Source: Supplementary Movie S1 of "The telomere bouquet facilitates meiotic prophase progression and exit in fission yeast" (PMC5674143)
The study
The authors film single fission yeast (Schizosaccharomyces pombe) zygotes going through meiosis and test what the telomere bouquet, the clustering of telomeres at the nuclear membrane near the spindle pole body (SPB), does in meiotic prophase. Bqt1 is a meiosis-specific protein needed to form the bouquet. They tag it with an auxin-inducible degron (AID), so that adding auxin can destroy it in cells expressing the ubiquitin ligase SCF-TIR1.

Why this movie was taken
It is the no-auxin control for that system, in cells otherwise wild type for recombination. Markers are Bqt1-AID-mCherry, Rap1-YFP (telomeres) and Sid4-Cerulean (SPB). The merged colours are not stated but are probably red, green and blue in that order, with overlap appearing white or yellowish. Single merged panel; each frame is a deconvolved continuous sweep through 3.6 µm of depth, taken every 5 min for about 135 min at 28 °C. Printed clock is h:min:s; scale bar 5 µm.

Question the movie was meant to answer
Without auxin, how do the Bqt1-AID, telomere and SPB signals behave, in position and intensity, as the cell goes through meiosis?

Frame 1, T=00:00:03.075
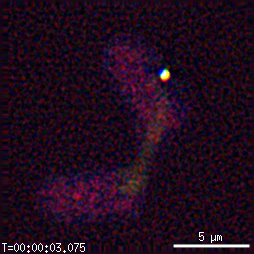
The system is a bent fission yeast zygote, formed when two mating cells fuse, now in meiotic prophase. At this stage Bqt1, together with Bqt2, links Rap1 on the telomeres to the nuclear-envelope protein Sad1, gathering chromosome ends beneath the SPB as the bouquet. Earlier work shows that dynein, pulling on microtubules from the SPB, then sweeps the nucleus back and forth (the "horsetail" movement), helping homologous chromosomes align and recombine. The bouquet also promotes later spindle formation. Auxin would let SCF-TIR1 mark Bqt1-AID for destruction; without it, this cell tests whether the tagged protein persists and supports a normal bouquet.

The bouquet is already built: Bqt1 and Rap1 share one compact, intense focus, with Sid4 overlapping at its edge, so essentially all detectable telomere clusters sit at a single SPB. The nucleus is probably in horsetail movement, because a faint, narrow haze, likely nucleoplasmic Rap1 and Bqt1, trails from near the focus through the bend into the other arm, about 8 µm in all. Sid4 lies on the side away from this tail, as expected if the SPB leads, although motion between channel exposures or misregistration could add to the offset. The diffuse signal filling both arms is probably cytoplasmic background.

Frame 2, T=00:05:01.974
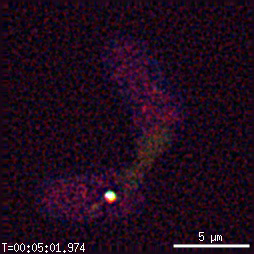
The dynein-driven horsetail movement has carried the bouquet into the other arm of the zygote. The joint Bqt1, Rap1 and Sid4 focus now lies about 9 µm in a straight line from its earlier site, having passed around the bend. That averages at least 1.7 µm/min, but 5-min sampling hides the path and any reversals. The faint nuclear haze now extends back through the bend toward the arm the focus left, so the bulk of the nucleus has swapped sides relative to the SPB. This strengthens the horsetail reading.

All three markers travelled as one unit, with no separate Rap1 focus left behind, so the telomere–SPB linkage is evidently bearing the pulling force with the degron-tagged Bqt1 in place. Bqt1 remains strong. Sid4 now overlaps the telomeres almost fully, so its earlier offset was not a fixed arrangement; motion between exposures or a changed viewing angle probably contributed.

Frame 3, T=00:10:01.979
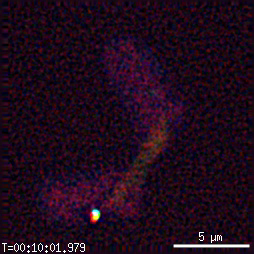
The nucleus is still stretched in horsetail form, with its bouquet end drawn farther into the same arm, about 1.6 µm from its last position and now near the edge of the cell. Elsewhere, cortex-anchored dynein pulls the SPB along microtubules, so this site near the cortex fits, although no microtubules or dynein are marked here. The small net shift need not mean slowing: in other work the SPB swings with a period of about 6 min at its most regular (PMC8392469) and moves at about 6 µm/min (PMC4831013), so it could have left and almost completed a round trip between frames. The faint Rap1 and Bqt1 haze now forms a narrow, more continuous band back to the bend, as expected if the trailing chromatin and nuclear envelope are under tension.

Bqt1 and Rap1 remain concentrated beside Sid4, with no stray telomere focus, so the bouquet holds. Sid4 now sits toward the tail side and Bqt1 away from it, contrary to the first note's SPB-leading geometry; motion between exposures or misregistration is the likelier cause.

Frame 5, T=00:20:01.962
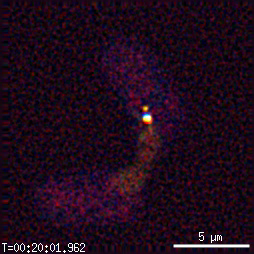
The horsetail movement has reversed: after lingering within about 0.4 µm of the cortical site at 15 min, the bouquet is now about 7.3 µm away, back at the bend on the side toward the original arm. The faint nuclear haze trails into the arm it left, so dynein pulling has probably drawn the SPB end through the nucleus's former position. Sid4 lies on the side away from the tail at both 15 and 20 min, again fitting an SPB-led nucleus, though channel timing remains a caveat.

A small second focus carrying Rap1 and Bqt1, without detectable Sid4, now sits about 0.6 µm ahead of the main cluster. It is probably one or a few telomeres briefly separated from the SPB but still holding Bqt1, so clustering is not absolute at every moment. Being ahead, it does not look like a telomere simply left behind, and movement during acquisition could have produced it. Most telomeres remain with the SPB, and Bqt1 stays bright.

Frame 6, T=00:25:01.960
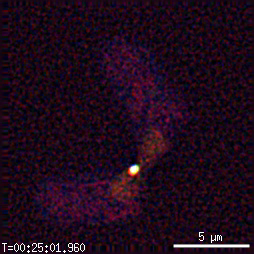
The SPB has reversed again and is probably passing back along the nucleus. The bouquet has a net shift of about 3.5 µm, toward the arm it had left, and the faint Rap1 and Bqt1 haze, until now a single tail, forms two lobes that narrow at the focus. Together they span roughly 5 µm, much the same stretch of the bend as before, so the nuclear bulk has moved less than its telomere–SPB end. Dynein probably pulls that attachment point first, folding the chromatin and envelope around it before they follow.

The small second Rap1–Bqt1 focus is no longer separate. Its telomeres probably rejoined the main cluster, fitting a transient separation, though overlap in the projected depth could hide them. Sid4 still overlaps the telomeres, and Bqt1 remains strong. The Sid4–Bqt1 offset keeps a similar orientation despite the net reversal, so the earlier SPB-led interpretation of that offset is weakened.

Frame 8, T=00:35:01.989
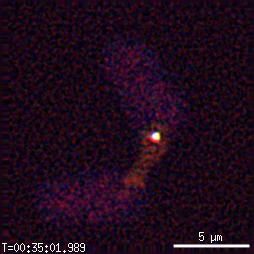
The SPB has reversed again, and the horsetail nucleus is strung out behind it. By 30 min the bouquet had moved about 2.4 µm back toward the original arm, then shifted only about 0.4 µm net by 35 min, a pause or an unseen round trip. The two nuclear lobes have given way to mainly one tail of faint Rap1 and Bqt1 haze reaching toward the second arm, with a little haze around and ahead of the focus. The far end of that haze has drawn in by about 1 µm, so the chromatin mass is probably following the pulled SPB–telomere end. The passage toward the second arm that seemed under way at 25 min is not seen to be completed.

Net moves are now smaller than the early 7–9 µm swings; dynein-driven movement may be weakening, but 5-min sampling cannot establish that. Bqt1 stays bright at the telomeres, with no detached Rap1 focus, so the untreated bouquet still holds. A small Bqt1-rich fringe beside it could be motion between channels.

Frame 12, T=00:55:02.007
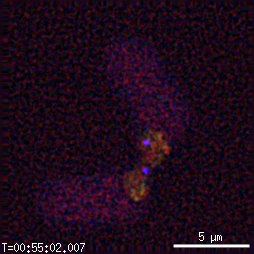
The zygote has left prophase: its bouquet has dissolved and its SPB has split in two, presumably to build the meiosis I spindle. Horsetail movement faded first, with net bouquet shifts falling from about 1.1 µm (35–40 min) to 0.5 and then about 0.2 µm, strengthening the earlier suspicion of weakening. By 50 min Rap1 had largely left the SPB, with one small Rap1–Bqt1 focus nearby, while Bqt1 still overlapped the single Sid4 focus. Telomere release therefore began before Bqt1 left the SPB. What triggers it is not known from this movie: CDK phosphorylates Rap1 to free telomeres from the nuclear envelope in mitosis, but mutants that mimic or block Rap1's meiotic phosphorylation still release the bouquet on time (PMC4660835).

Now two Sid4 foci lie about 1.9 µm apart. The bright Bqt1 focus is gone, leaving only a faint trace, more evident at one SPB than the other, although Bqt1 haze still fills the nucleus at about its bouquet-stage level. Rap1 is spread through the nucleus with faint peripheral patches, probably dispersed telomeres. Without auxin, Bqt1's departure from the SPB is probably normal meiotic exit. The two nuclear lobes existed by 40 min, before SPB separation, so they do not show chromosome segregation.

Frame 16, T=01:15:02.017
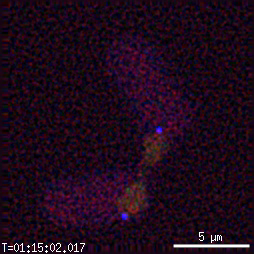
The zygote has built its meiosis I spindle and is probably now entering anaphase I. Its two SPBs moved fast at first, from 1.9 to 4.0 µm apart within 5 min. Their separation then levelled off at about 4.6–4.8 µm (65–70 min) before lengthening again to 6.1 µm. That pattern fits spindle assembly, a metaphase plateau and the start of anaphase B, although tilt in depth could distort these projected lengths and no spindle or chromosome marker is present.

The SPBs, beside and between the nuclear lobes at 55 min, now cap the nucleus's opposite ends. The two lobes persist, but a thinner neck joins them and their centres moved about 1 µm apart in the last 5 min, alongside the renewed SPB separation. This is better evidence for segregation than the earlier lobing.

At 60 min the faint Bqt1 trace was clearer at the other SPB, toward the second arm, so the imbalance at 55 min was not a fixed preference for one pole unless the SPBs swapped places between frames. Neither SPB holds Bqt1 above the nuclear haze now, while Sid4 stays bright. Nuclear Bqt1 has itself fallen by about a third since 55 min, whereas the Rap1 haze has not, so Bqt1 is probably being lost during meiosis I. The untreated bouquet thus came apart before an apparently normal, bipolar division.

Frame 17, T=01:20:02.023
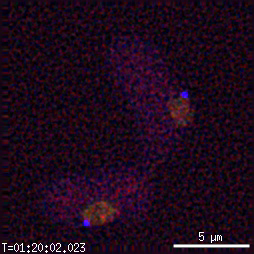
The zygote is completing meiosis I: anaphase B has driven its two sets of chromosomes apart, confirming the anaphase reading of the last note. The SPBs went from 6.1 to about 10.6 µm apart, roughly 0.9 µm/min and the fastest sustained separation since the plateau. Each moved a similar distance (2.6–2.9 µm), as expected if the spindle midzone pushes both poles outward. Elsewhere in fission yeast, kinesins that slide antiparallel microtubules drive this; the spindle itself is unlabelled here.

The nuclear lobes are now two compact bodies about 8.5 µm apart, with no visible neck between them. The nuclear envelope has therefore probably divided, although a thin bridge could be too faint to detect. Each nucleus keeps one Sid4 focus at its outer end, so the SPBs lead.

Bqt1 haze has risen in both nuclei alike, to nearly twice its level above the cytoplasm five minutes ago, while Rap1 haze is almost unchanged. Nuclear compaction alone should concentrate both, so Bqt1 is probably being newly made, spared from destruction or drawn back into the nuclei as meiosis I ends. It forms no bouquet-like focus at either SPB. The untreated cell thus divides its nucleus into two similar halves.

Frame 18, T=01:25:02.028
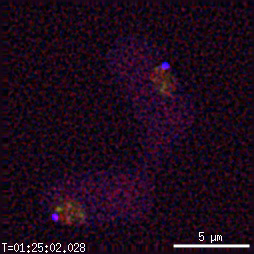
Anaphase B, or movement following on from it, is still carrying the two meiosis I nuclei apart, now along the zygote's curved arms. The straight-line distance between SPBs grew from 10.6 to about 12.3 µm, far less than in the previous interval. Yet each SPB travelled 2.1–2.3 µm, only slightly less than before, because the two turned into different arms. The unlabelled spindle is therefore probably bending within the zygote as it elongates, although it may already have disassembled, leaving other microtubules to position the nuclei.

Both nuclei moved about 2 µm, each with its Sid4 focus still at the outward end, as expected if force acts through the SPB. The nuclei remain similar in size, with no visible bridge.

Rap1 is still dim, with small patches at the nuclear edge, one near an SPB; these could be telomere groups, but no bouquet has reformed. The raised nuclear Bqt1 haze is maintained in both nuclei. Some Bqt1 signal also overlaps both SPBs, more clearly the one near the Rap1 patch, but one frame cannot show that Bqt1 has reattached there.

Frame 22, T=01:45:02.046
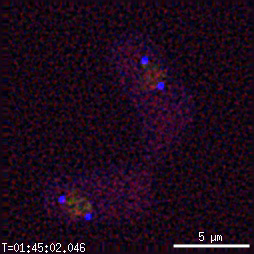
The zygote has left the short gap between divisions and is entering meiosis II. Outward nuclear movement stopped by about 90 min, so meiosis I anaphase was over, and each nucleus kept a single Sid4 focus until 95 min. Both foci lengthened by 100 min and are now pairs about 2.0 µm apart on opposite sides of each nucleus. The two SPBs have thus separated almost in step, probably because the nuclei share a cytoplasm and its rising CDK activity, and are presumably building two unlabelled spindles. Earlier SPB duplication would be hidden by the resolution.

Nuclear Bqt1 kept rising through the gap, to more than twice its 75 min level by 95–100 min, then fell by about 40% in the last 5 min as the SPBs separated. Rap1 changed far less, so this is a selective second loss of Bqt1 at division entry. It may be destroyed or exported each time the cell enters a division, though neither is seen directly. A bright Bqt1 focus at one nuclear edge, about 1 µm from the SPB, appeared only at 90 min. Signal over the SPBs at 95–100 min cannot be separated from the nuclear haze. Rap1 stays dim and patchy, so meiosis II begins without a visible bouquet being rebuilt.

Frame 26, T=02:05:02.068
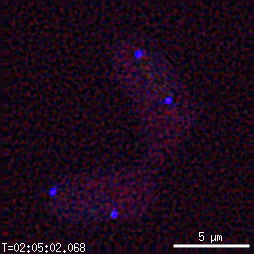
Both nuclei are probably now entering anaphase II, nearly in step. Each pair of Sid4-marked SPBs first held a meiosis II plateau, at about 2.3–2.5 µm in one nucleus and 2.6–2.9 µm in the other from 110 to 120 min, as expected of metaphase spindles. In the last 5 min the pairs lengthened together to about 3.6 and 4.3 µm, with both poles of each moving apart. The shared cytoplasm probably synchronises APC/C activation, although spindles and chromosomes are unmarked.

Nuclear Bqt1 had continued its fall from the start of meiosis II, to about a third of its peak by 115–120 min. The Rap1 haze behaved differently: it dimmed only slightly up to 120 min, then almost vanished as the SPBs separated, leaving a faint stretched trace in one nucleus. Elsewhere in fission yeast, nuclear proteins leak into the cytoplasm at anaphase II although the nuclear envelope looks intact ("virtual" envelope breakdown; PMC4735346), which could explain this sudden loss. Dilution in stretching nuclei and bleaching could contribute, and segregation itself can hardly be followed now. No bouquet or Bqt1 focus has formed at any of the four SPBs.

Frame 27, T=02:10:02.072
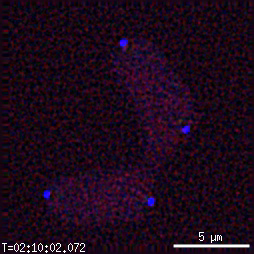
Anaphase B of meiosis II is now well under way in both halves of the zygote, confirming the last note. The Sid4-marked SPB pairs lengthened from 3.6 to about 7.0 µm and from 4.3 to about 6.9 µm, or 0.5–0.7 µm/min, far beyond the plateau and still nearly in step. Midzone sliding of the unlabelled spindles probably drives this.

Unlike in meiosis I, the poles did not move equally: the inner SPBs advanced 2.2–2.5 µm toward the bend, the outer ones only about 1.2 and 0.4 µm. The outer poles probably meet the cell ends, so each spindle's growth pushes mainly its inner pole, bringing the two inner SPBs to about 5.2 µm apart. Four well-spaced poles suit four future spores.

Faint Bqt1-channel haze fills both arms without nuclear outlines. The loss of nuclear Rap1 signal therefore persists, compatible with leakage but not proof of it. A faint trace beside one outer SPB is too weak to call returning Bqt1 or telomeres.

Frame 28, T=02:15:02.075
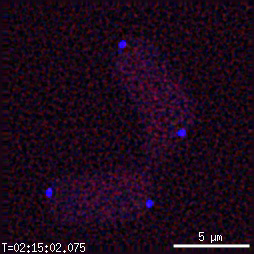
Meiosis II anaphase B has ended in both halves of the zygote. One Sid4-marked SPB pair is still about 7.0 µm apart, and the other measures 6.6 µm instead of 6.9 µm. Each SPB shifted only 0.1–0.4 µm, after inner poles had advanced more than 2 µm in the previous interval. The unlabelled spindles have probably reached full length and may be disassembling. The slight shortening could be relaxation or tilt in depth, and 5-min sampling could hide an earlier peak.

The near-simultaneous stop again suggests shared cytoplasmic control. In other work, forespore membranes growing from the SPBs enclose the four nuclei at about this stage, but neither membranes nor spores are visible here.

Nuclear Rap1 has not recovered, so the nuclei remain untraceable. The faint trace beside one outer SPB did not persist, so it was probably noise. Without auxin, Bqt1 thus held the SPB through the bouquet stage and left it around meiosis I entry. It rose again as nuclear haze between the divisions without rebuilding a bouquet, and was lost a second time during meiosis II, while the SPBs completed two bipolar divisions, giving four well-spaced poles.

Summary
In meiotic prophase, Bqt1 ties telomeres to the nuclear envelope beneath the SPB, so that pulling on the SPB, by dynein in earlier work, moves the whole nucleus. This zygote began with Bqt1, Rap1 and Sid4 in one bouquet focus trailed by a stretched nucleus. The focus swung between the two arms, with two net displacements of 7–9 µm between 0 and 20 min, then slowed from about 35 min.

By 50 min Rap1 had largely left the SPB while Bqt1 remained there. By 55 min the Bqt1 focus had gone, leaving a faint trace and nuclear haze, and the SPB had become two, presumably building the meiosis I spindle. The SPBs held a plateau around 65–70 min, then moved apart and carried two nuclei into opposite arms by 85 min. Nuclear Bqt1 rose again from 80 to 100 min, then fell as both SPBs became pairs by 105 min; these plateaued, then lengthened nearly in step from 125 min. By 135 min, four well-spaced SPBs marked the end of meiosis II elongation. Spindles and chromosomes were inferred, not labelled.

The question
Without auxin, Bqt1-AID stays bright and joined to Rap1 and Sid4 through the bouquet stage (0–45 min), moving with them as one unit. Rap1 disperses from the SPB first (50 min). The Bqt1 focus then fades (55–60 min), and neither SPB carries Bqt1 above the nuclear haze by 75 min. Nuclear Bqt1 falls to a low at 75 min, more than doubles by 95–100 min without forming a bouquet, and declines again through meiosis II. Rap1 stays as nuclear haze until anaphase II. Sid4 stays bright throughout, going from one focus to two, then four.

The movie answers this clearly for one cell, best at 0, 20, 50–60, 75, 100–105 and 135 min. Bleaching cannot explain a fall that reverses, but the movie only partly shows that Bqt1 loss is normal: no untagged or auxin-treated cell is shown in it, and 5-min sampling hides fast steps.

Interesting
1. Nuclear Bqt1 fell in meiosis I, rose between the divisions and fell again at meiosis II entry, while Rap1 haze changed little over the same time. Bqt1 may be removed whenever a division begins and be re-made, or return to the nucleus, in between. The rise and second fall are fairly certain in this cell; the cause is a guess. Following untagged-degron Bqt1 with a stable nuclear marker, with CDK or the proteasome inhibited, would test it.

2. A small Rap1–Bqt1 focus sat about 0.6 µm from the main cluster at 20 min and was no longer separate at 25 min. Bouquet attachments may detach and recover under pulling while telomeres keep Bqt1. Confidence is moderate to low, since motion during acquisition could mimic it; second-scale simultaneous imaging, with and without dynein, would test it.

3. The nuclear Rap1 haze nearly vanished between 120 and 125 min, as SPBs separated, and had not returned by 135 min; nuclear Bqt1 had mostly gone earlier. The Rap1 loss fits nuclear leakage at anaphase II, known from other work (PMC4735346). The loss is fairly certain but leakage is only plausible; a nuclear-localised GFP with an envelope marker would separate it from dilution, degradation or bleaching.

